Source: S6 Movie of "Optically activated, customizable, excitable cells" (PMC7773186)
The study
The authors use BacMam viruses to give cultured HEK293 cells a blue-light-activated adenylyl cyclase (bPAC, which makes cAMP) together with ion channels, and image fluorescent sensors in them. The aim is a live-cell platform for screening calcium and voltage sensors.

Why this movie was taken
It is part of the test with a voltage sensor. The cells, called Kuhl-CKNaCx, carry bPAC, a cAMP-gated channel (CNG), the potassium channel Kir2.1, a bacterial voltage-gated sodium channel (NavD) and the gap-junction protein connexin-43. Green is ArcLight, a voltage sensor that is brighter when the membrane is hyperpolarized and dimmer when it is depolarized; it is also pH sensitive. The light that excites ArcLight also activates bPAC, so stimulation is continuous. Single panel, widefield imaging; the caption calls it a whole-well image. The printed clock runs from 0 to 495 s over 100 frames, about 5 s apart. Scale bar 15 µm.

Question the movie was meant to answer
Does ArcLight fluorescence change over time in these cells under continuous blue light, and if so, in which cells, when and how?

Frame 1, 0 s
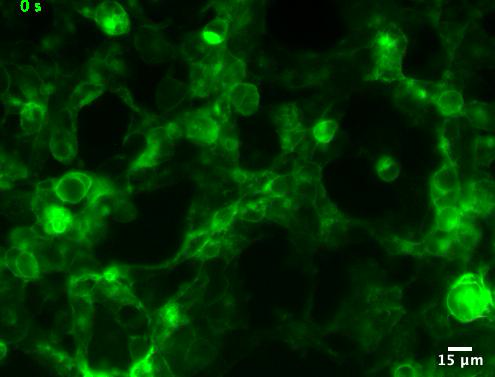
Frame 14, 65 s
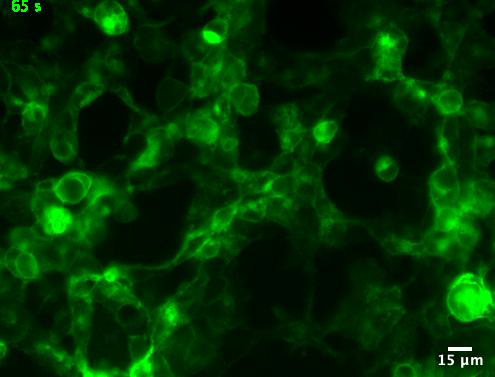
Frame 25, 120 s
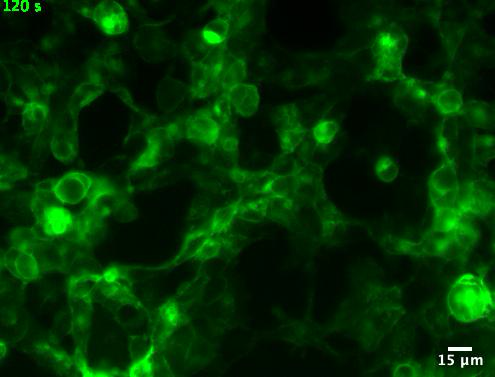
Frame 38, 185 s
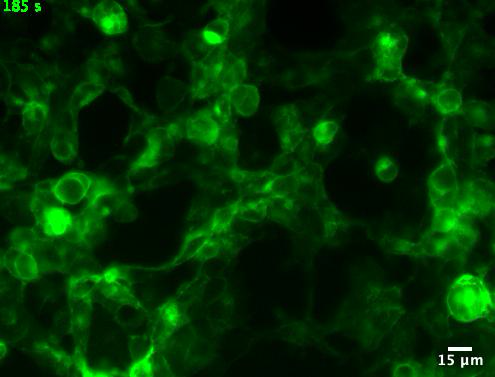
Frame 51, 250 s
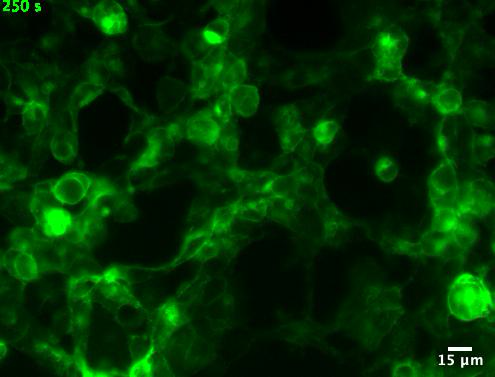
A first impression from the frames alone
Single-cell ArcLight falls are spread almost evenly over eight minutes of constant light. The notes place falls near 0-45, 85, 170, 230, 265 (two cells), 300, 320, 390 and 420 s. If light steadily raised cAMP to a plateau and each cell had a fixed threshold, onsets should bunch early and then thin out. A nearly steady trickle fits random escape from a quiet state, or slow spontaneous events unrelated to light, at least as well. With so few cells, the lack of bunching is only suggestive.

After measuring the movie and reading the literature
Engineered cells depolarize out of step under light
Under constant blue light about sixteen sites in a sheet of engineered kidney cells lose voltage-sensor brightness at scattered times over eight minutes, which fits the spontaneous, uncoordinated activity the authors already describe, although no dark recording exists to prove that light is not the cause.

What cannot be tested comes first: the paper offers no ArcLight recording in the dark, without bPAC, or at another light dose. The timing can be measured; its cause cannot.

The timing is as the reader described. Sixteen hand-checked falls, about 9-30% deep, occur at about 58 bright cell-sized units, and 11 of the 16 come after 100 s. With no hand picking, 12 detector settings giving 5-28 falls never reject a constant rate and always reject a rate thinning out over 100 s. Slower thinning, over 200 s or more, remains possible because the numbers are small.

Several measurements pull the other way. In the hand-timed set, five onsets come by 60 s where 1.4 were expected, on a cut chosen afterwards; the automatic sets do not repeat this, though they cannot see the first 25 s. The separate recording S7 has 8 of 21 falls by 150 s, or 5 of 17 when coupled falls are merged (p=0.004 and 0.06). Weak steps are almost balanced by rises (28 against 24), so only the stronger ones are trustworthy. Flicker in dark regions is an encoding artefact.

The calcium movie S4 is the nearest thing to a dark baseline. If its one-frame brightenings mark the blue flashes, events run at 0.71 per frame before light, burst to 4.45 just after the first flash, and settle at 1.22; the second gives little. That supports light-independent activity plus brief recruitment, and perhaps a raised later rate. It is one movie, with another sensor and bPAC dose.

Random escape is not established as the mechanism. About five S6 sites brighten for minutes before falling, so they are not quiet. Regular cycling is not established either: two of eight chosen S7 positions showed three maxima, but none of 48 unselected units did.

Most of this is in the source paper. Fig 7B Trace One appears to be the rounded S6 cell; Fig 7C shows ArcLight peaks accumulating steadily over 16 minutes; calcium rasters show peaks before light, bunching after the first flash in many wells and then continuing; the text calls activity spontaneous and uncoordinated. Spontaneous firing of HEK cells with Kir2.1 and a sodium channel was already known (PMC3877367), although fibroblasts with similar channels were said to be unlikely to fire unprompted (PMC5071848). What remains is a small caution about the Fig 7 legend, which attributes the depolarization to bPAC without a dark voltage baseline. A red voltage sensor would allow one.

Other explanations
1. Light-driven cAMP with cell-specific thresholds, as main cause (20%). For: early excess in S7, post hoc in S6; S4 burst. Against: cAMP rises over about 100 s after one 20 ms flash and more light saturates the sensor, while tau=100 s is rejected in 12 of 12 settings. Slow, uneven cAMP with low bPAC (tau 200 s or more) is not excluded.
2. Mechanism inside the best explanation, not decided: (a) memoryless random escape. For: KS, interval CV 0.85 inside the null. Against: about 5 of 16 S6 sites brighten for 100-400 s before falling, so they are not quiet. (b) slow cycles at random phase. For: 2 of 8 chosen S7 positions show three maxima 275-350 s apart. Against: unselected, 0 of 48 S7 units show three maxima and 1 of 48 shows two; 1 of 58 in S6 shows two. General cycling is not supported.
3. Motion, focus, bleaching or encoding for the main falls (8%). Against: single-signed whole-cell blobs, abrupt onset, partial recovery. For: weak steps are nearly balanced by rises at 4%.
4. pH effect on ArcLight as main cause (5%), untestable here.

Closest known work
Nearest: PMC7773186 (source, opened): same cells, and one of the same falls plotted; cumulative ArcLight peaks and calcium peak times plotted. Left as new: only an explicit onset-time test in one small ArcLight field.
PMC3877367 (opened at passages): HEK cells with NaV1.3 and Kir2.1 spike spontaneously; differs in being fast (about 3 Hz) and wave-like.
PMC11132041 (opened at passages): spontaneous voltage fluctuations in unmodified HEK293T cells; millisecond to second scale, small.
PMC5071848 (opened at passages): BacNav, Kir and Cx43 engineered fibroblasts, stated to be unlikely to fire spontaneously, which counts against easy spontaneity from these channels alone.
PMC4608135 (search summary only): models of resting-potential bistability.

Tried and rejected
General slow oscillation: dropped after the unselected count found 0 of 48 S7 units with three maxima. Robust early bunching in S6: absent from all 12 automatic sets. KS on all 49 raw hits (p=0.67) set aside because it includes flicker. Spatial spreading: Mantel p=0.15. S7 as another view of S6: template matches at most 0.63. S4 flash-frame artefact: frames 101-102 and 201-202 replaced, burst remained. A check was a syntax error.

